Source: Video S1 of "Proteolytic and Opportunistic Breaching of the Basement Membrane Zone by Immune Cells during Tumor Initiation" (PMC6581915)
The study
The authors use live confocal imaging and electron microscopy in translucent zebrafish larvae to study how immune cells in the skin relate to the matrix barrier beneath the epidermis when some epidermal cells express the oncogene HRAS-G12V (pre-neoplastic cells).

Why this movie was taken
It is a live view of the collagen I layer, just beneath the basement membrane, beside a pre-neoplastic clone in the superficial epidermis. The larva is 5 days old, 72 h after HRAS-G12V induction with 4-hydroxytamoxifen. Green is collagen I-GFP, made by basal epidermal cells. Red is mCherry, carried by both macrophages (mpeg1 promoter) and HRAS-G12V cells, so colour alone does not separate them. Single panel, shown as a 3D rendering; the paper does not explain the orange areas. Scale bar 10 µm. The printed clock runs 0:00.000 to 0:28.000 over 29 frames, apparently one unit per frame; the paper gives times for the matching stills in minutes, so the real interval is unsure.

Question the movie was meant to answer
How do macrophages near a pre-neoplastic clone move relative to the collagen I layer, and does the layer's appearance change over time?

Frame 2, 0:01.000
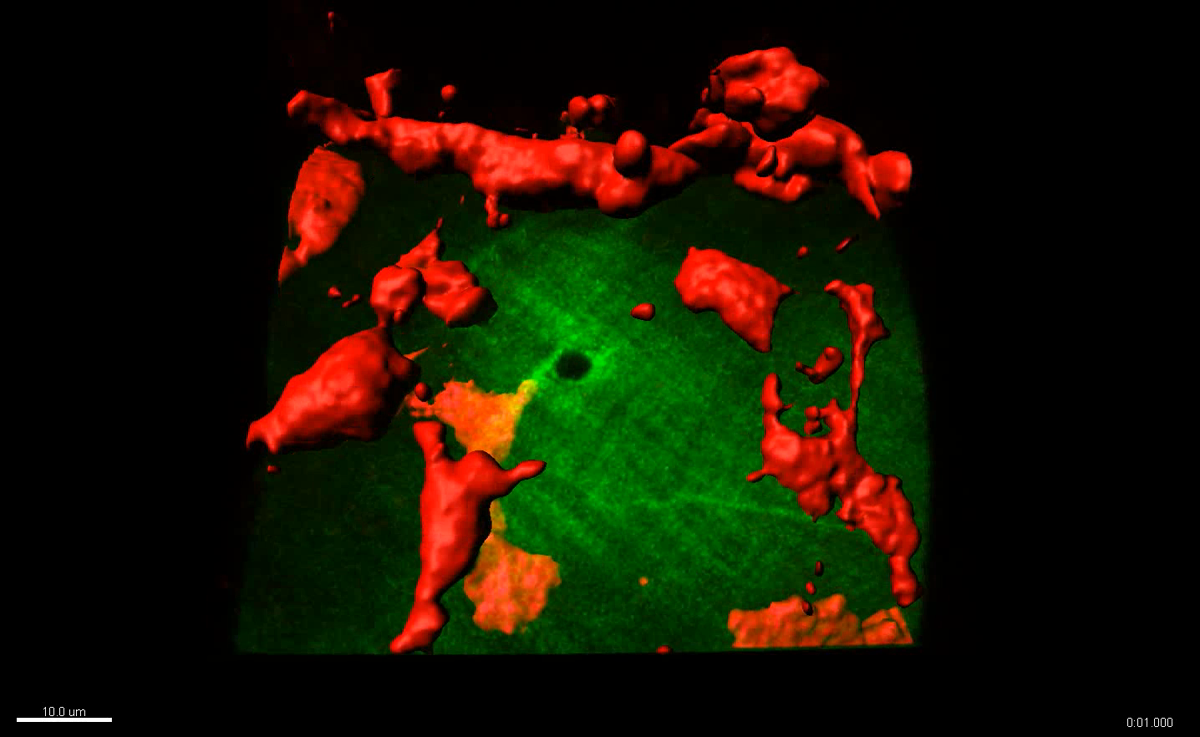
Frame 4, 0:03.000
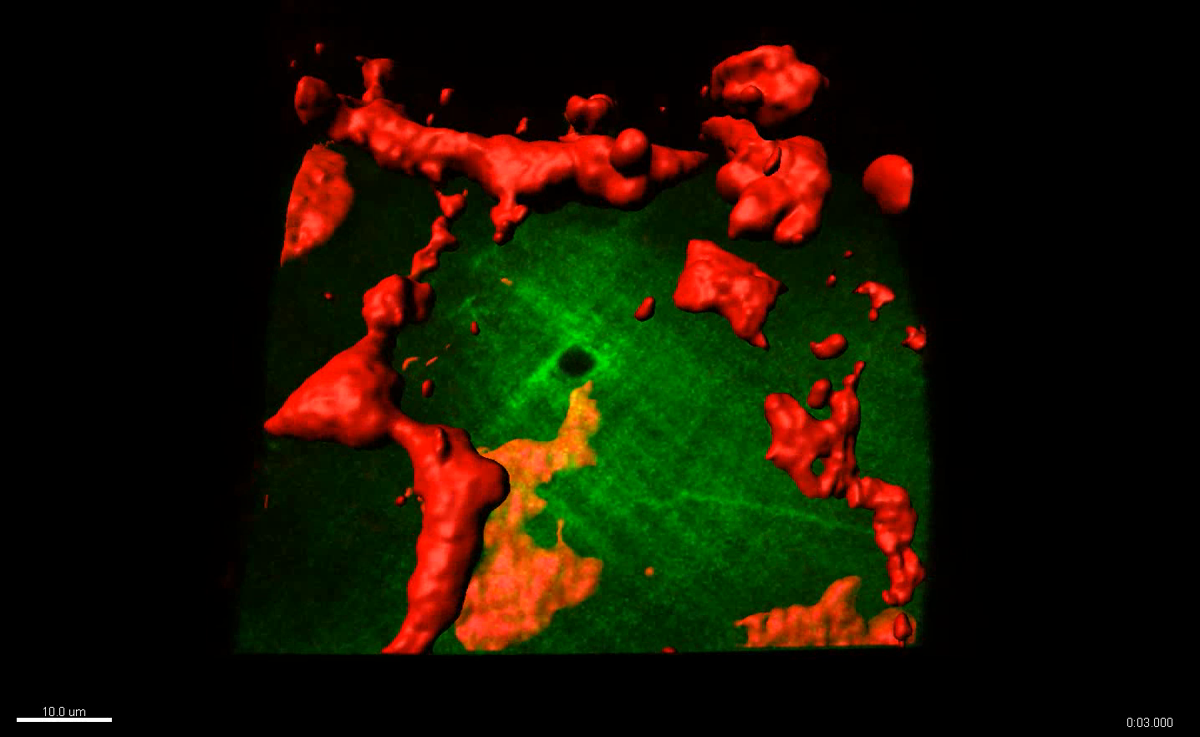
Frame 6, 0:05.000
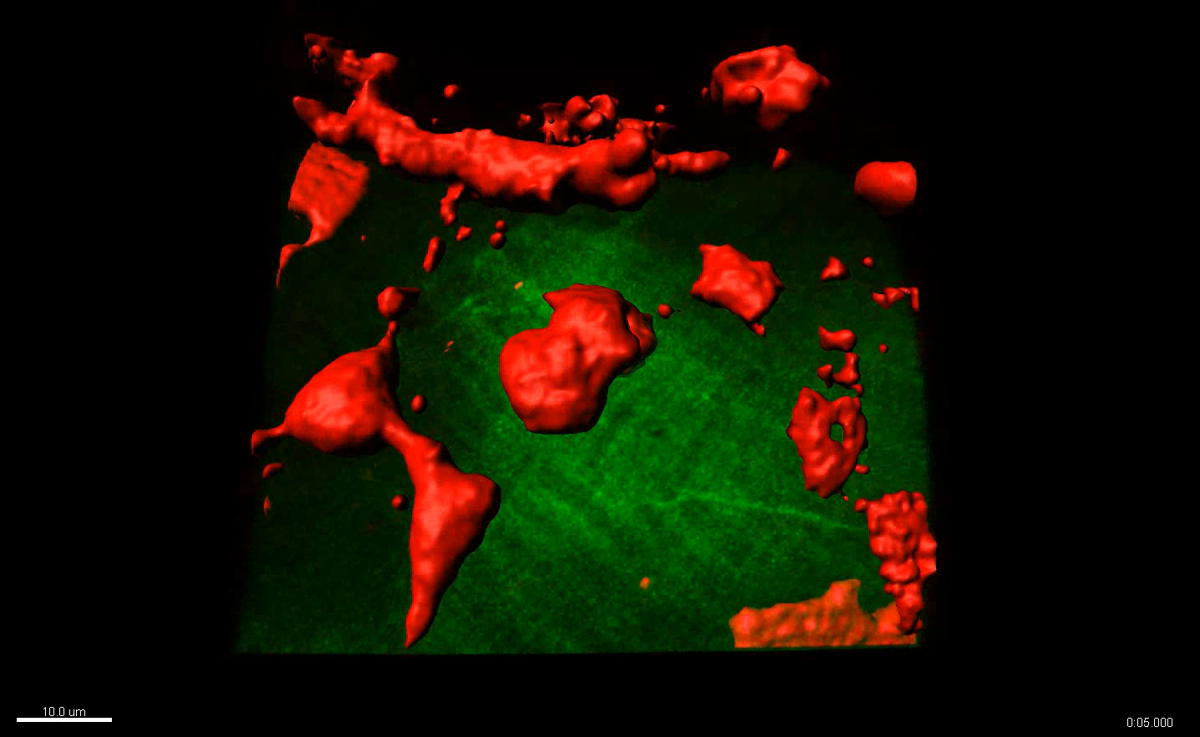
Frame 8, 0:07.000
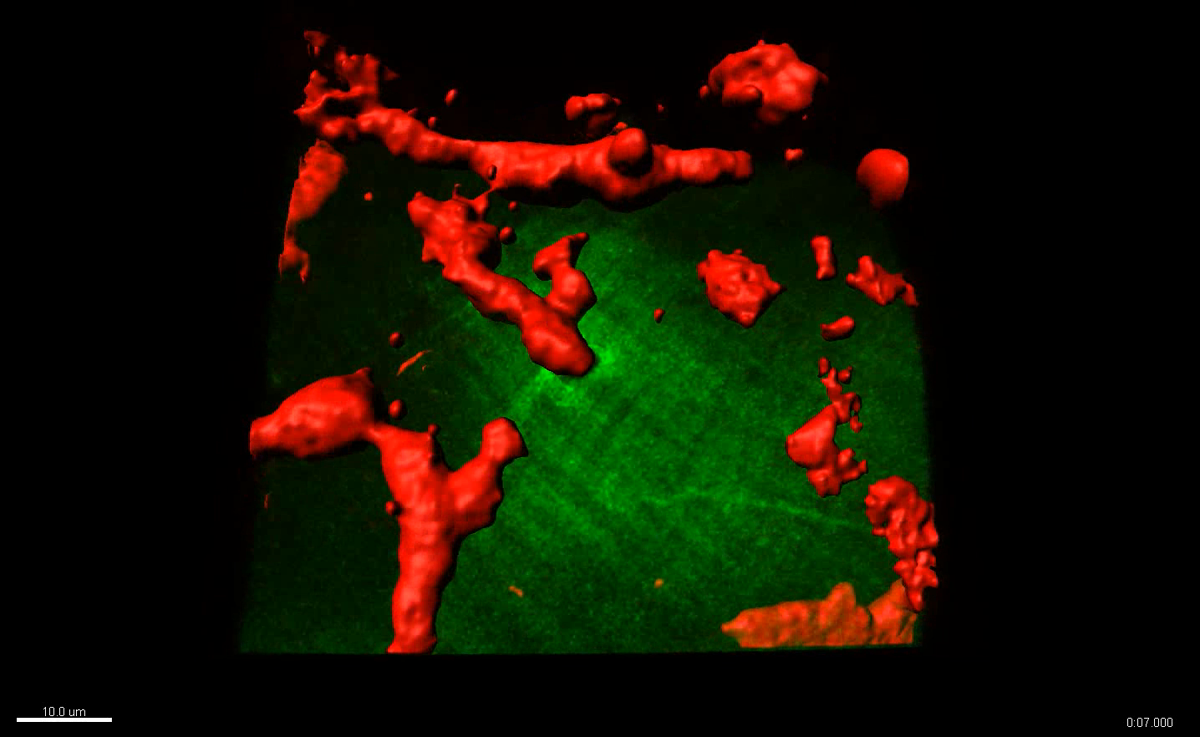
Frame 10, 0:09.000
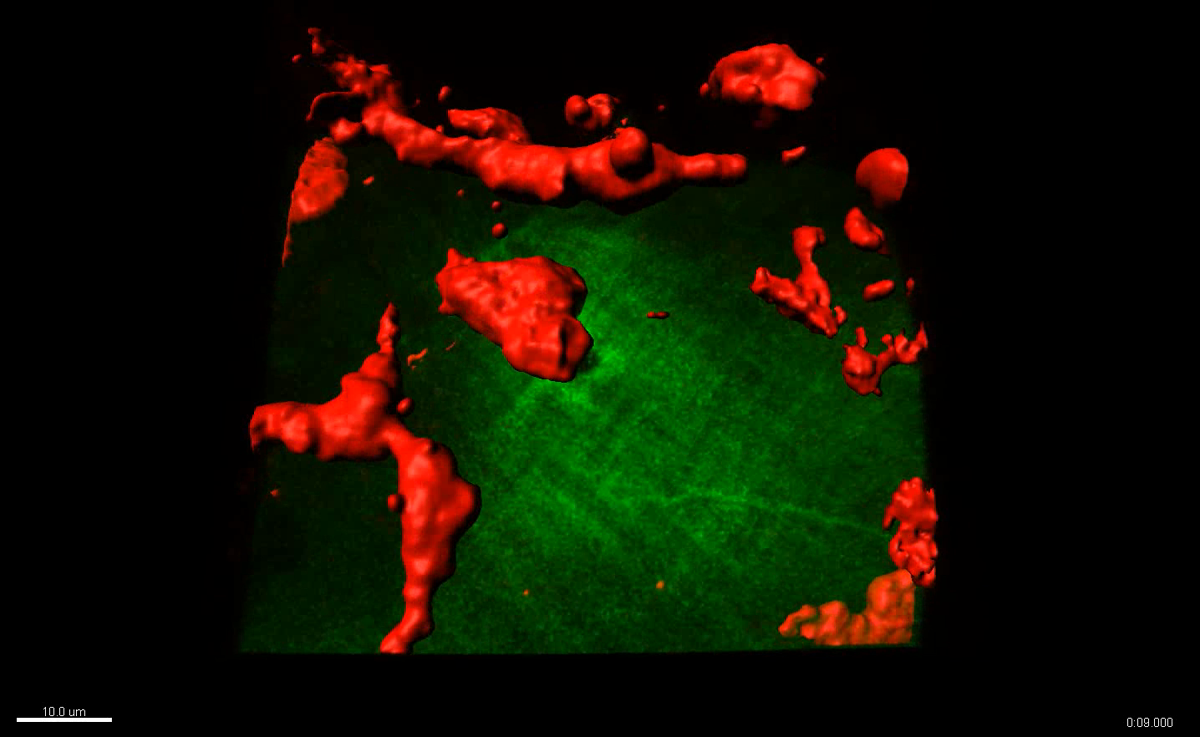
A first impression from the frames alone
Probable macrophage crossing through a hole that already exists and is much narrower than the cell. Seen: a blended-signal body sends an arm to the rim (frame 4). A pure-mCherry body then bulges over the gap while a blended tail still leads to it (frame 5). Next the blended signal is nearly gone and the pure-mCherry body is larger (frame 6). When re-exposed in frame 9, the gap is empty and of similar area, with a tilted oval shape. Inference: one cell squeezed through a 3 to 4 µm opening without lastingly widening it, so the cell deformed strongly and the rim probably gave and recoiled. Use of existing openings fits the study's subject; the least explained part is that the rim survives with its area unchanged.

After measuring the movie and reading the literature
Macrophage squeezes through existing hole in skin matrix
In one event, an immune cell (probably a macrophage) passes within minutes through a roughly 3 µm hole that was already in the collagen sheet under the skin, and the hole is about the same size when next seen; the paper itself reports this crossing.

What cannot be tested comes first. This is a surface render, with no z-stack and one red label, so neither a neck inside the hole nor volume balance can be shown, and the rim is hidden during the passage.

Immune cells heading for abnormal skin cells must pass a collagen sheet. The first reader saw a mCherry cell apparently pass a small gap in it without changing the gap. In this one event the pixels agree. The gap is open and empty in 4 of 4 frames before the crossing, at 6.8-7.5 µm² and about 3.3 by 2.7 µm. In frame 4 an orange body sends an arm to its rim; in frame 5 a pure-red body covers it while an orange tail leads in; in frame 6 the orange is almost gone. Orange means 'under the mat': collagen texture shows over orange bodies in 8 of 8 frame pairs (r 0.34-0.55) but not over pure-red bodies (5 of 5 at 0.23 or less), and an orange body appears plain red where the gap exposes it. In frame 9 the gap is 7.3 µm² again, with a tilt of about 25°.

The best reading, about 85%, is one probable macrophage crossing a pre-existing gap without lasting widening. That it is one cell, that it is a macrophage, and that it deforms strongly are inferred. That the rim stretched and recoiled is untested.

'Unchanged' holds for frame 9. The gap then measures 5.2-5.8 µm² in frames 11-14 and 5.7-6.9 in frames 15-23. At frames 24-29, as other cells reach the rim from beneath, it falls to about 2 µm² at a fixed cut-off, but only from 6.5 to 4.1 when the cut-off follows the gap's own floor, which brightens. So late narrowing is mixed with infill or tilt. Away from the gap, green level and sharpness are steady. This is one gap, and no cause can be named.

The crossing is the published message. Figure 2G prints frames 4, 5, 8 and 29 of this event, and the text says holes sometimes stay open and sometimes shrink. Supplement figures S2-S4 add no time course. Pores that widen and recoil around macrophages were later shown on explanted membrane (PMC9613642). The one other movie shows no comparable resolved transit.

Verdict: real, rightly read except for the recoil, and already in the source paper. What remains is a gap-area curve for a single hole.

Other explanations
1. Two cells, one withdrawing below as another covers the gap from above: about 0.09. For: neck unseen, one label. Against: no pure-red body of that size near the gap in frame 4, and blended area falls as red appears.

2. Rendering artefact, the mCherry surface switching from blended to opaque without a crossing: about 0.04. Against: another blended patch stays blended in the same frames, and texture separates the two classes.

3. Widening of the gap by proteolysis during transit: about 0.02. Against: no net widening in frame 9; transient widening cannot be tested.

4. Within the crossing: elastic rim versus a rigid rim with a thinning cell is undecided; rim hidden in frames 5-7.

5. Late gap change (frames 24-29) as a global focus or bleaching effect: unlikely, since clean-patch green goes 69.0 to 67.2 and fine contrast 0.073 to 0.079 from frames 23 to 29. Local tilt, or material filling the gap, is not excluded and gains support from the rising gap floor.

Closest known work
PMC6581915 (opened, source): the same event; pre-existing hole, fast crossing, holes staying open or shrinking. Left over: the gap-area time course.

PMC9613642 (passages opened), nearest independent paper: macrophages deform through preformed pores of explanted basement membrane, pores widen during passage and recoil elastically over 4 and 24 h. Same principle, and it shows the recoil that this movie cannot. Differs: ex vivo, laminin label, proteases blocked, hours not minutes. It cites Pflicke and Sixt 2009 for dendritic cell portals that retract (not found in a check, not opened).

PMC3448630 (passages opened): neutrophils use and enlarge low-expression regions of venular basement membrane; there the outcome is larger regions.

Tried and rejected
Early gap segmentations failed (lost the drifting gap after frame 14) and were replaced. A first texture script returned nothing; a free search over shifts gave noisy red controls up to 0.47, so it was rerun at drift-predicted shifts, where the classes separate. A strong late narrowing to one third was weakened by the midway threshold. Rim recoil and volume balance: not testable here. Searches for other cases: checks.

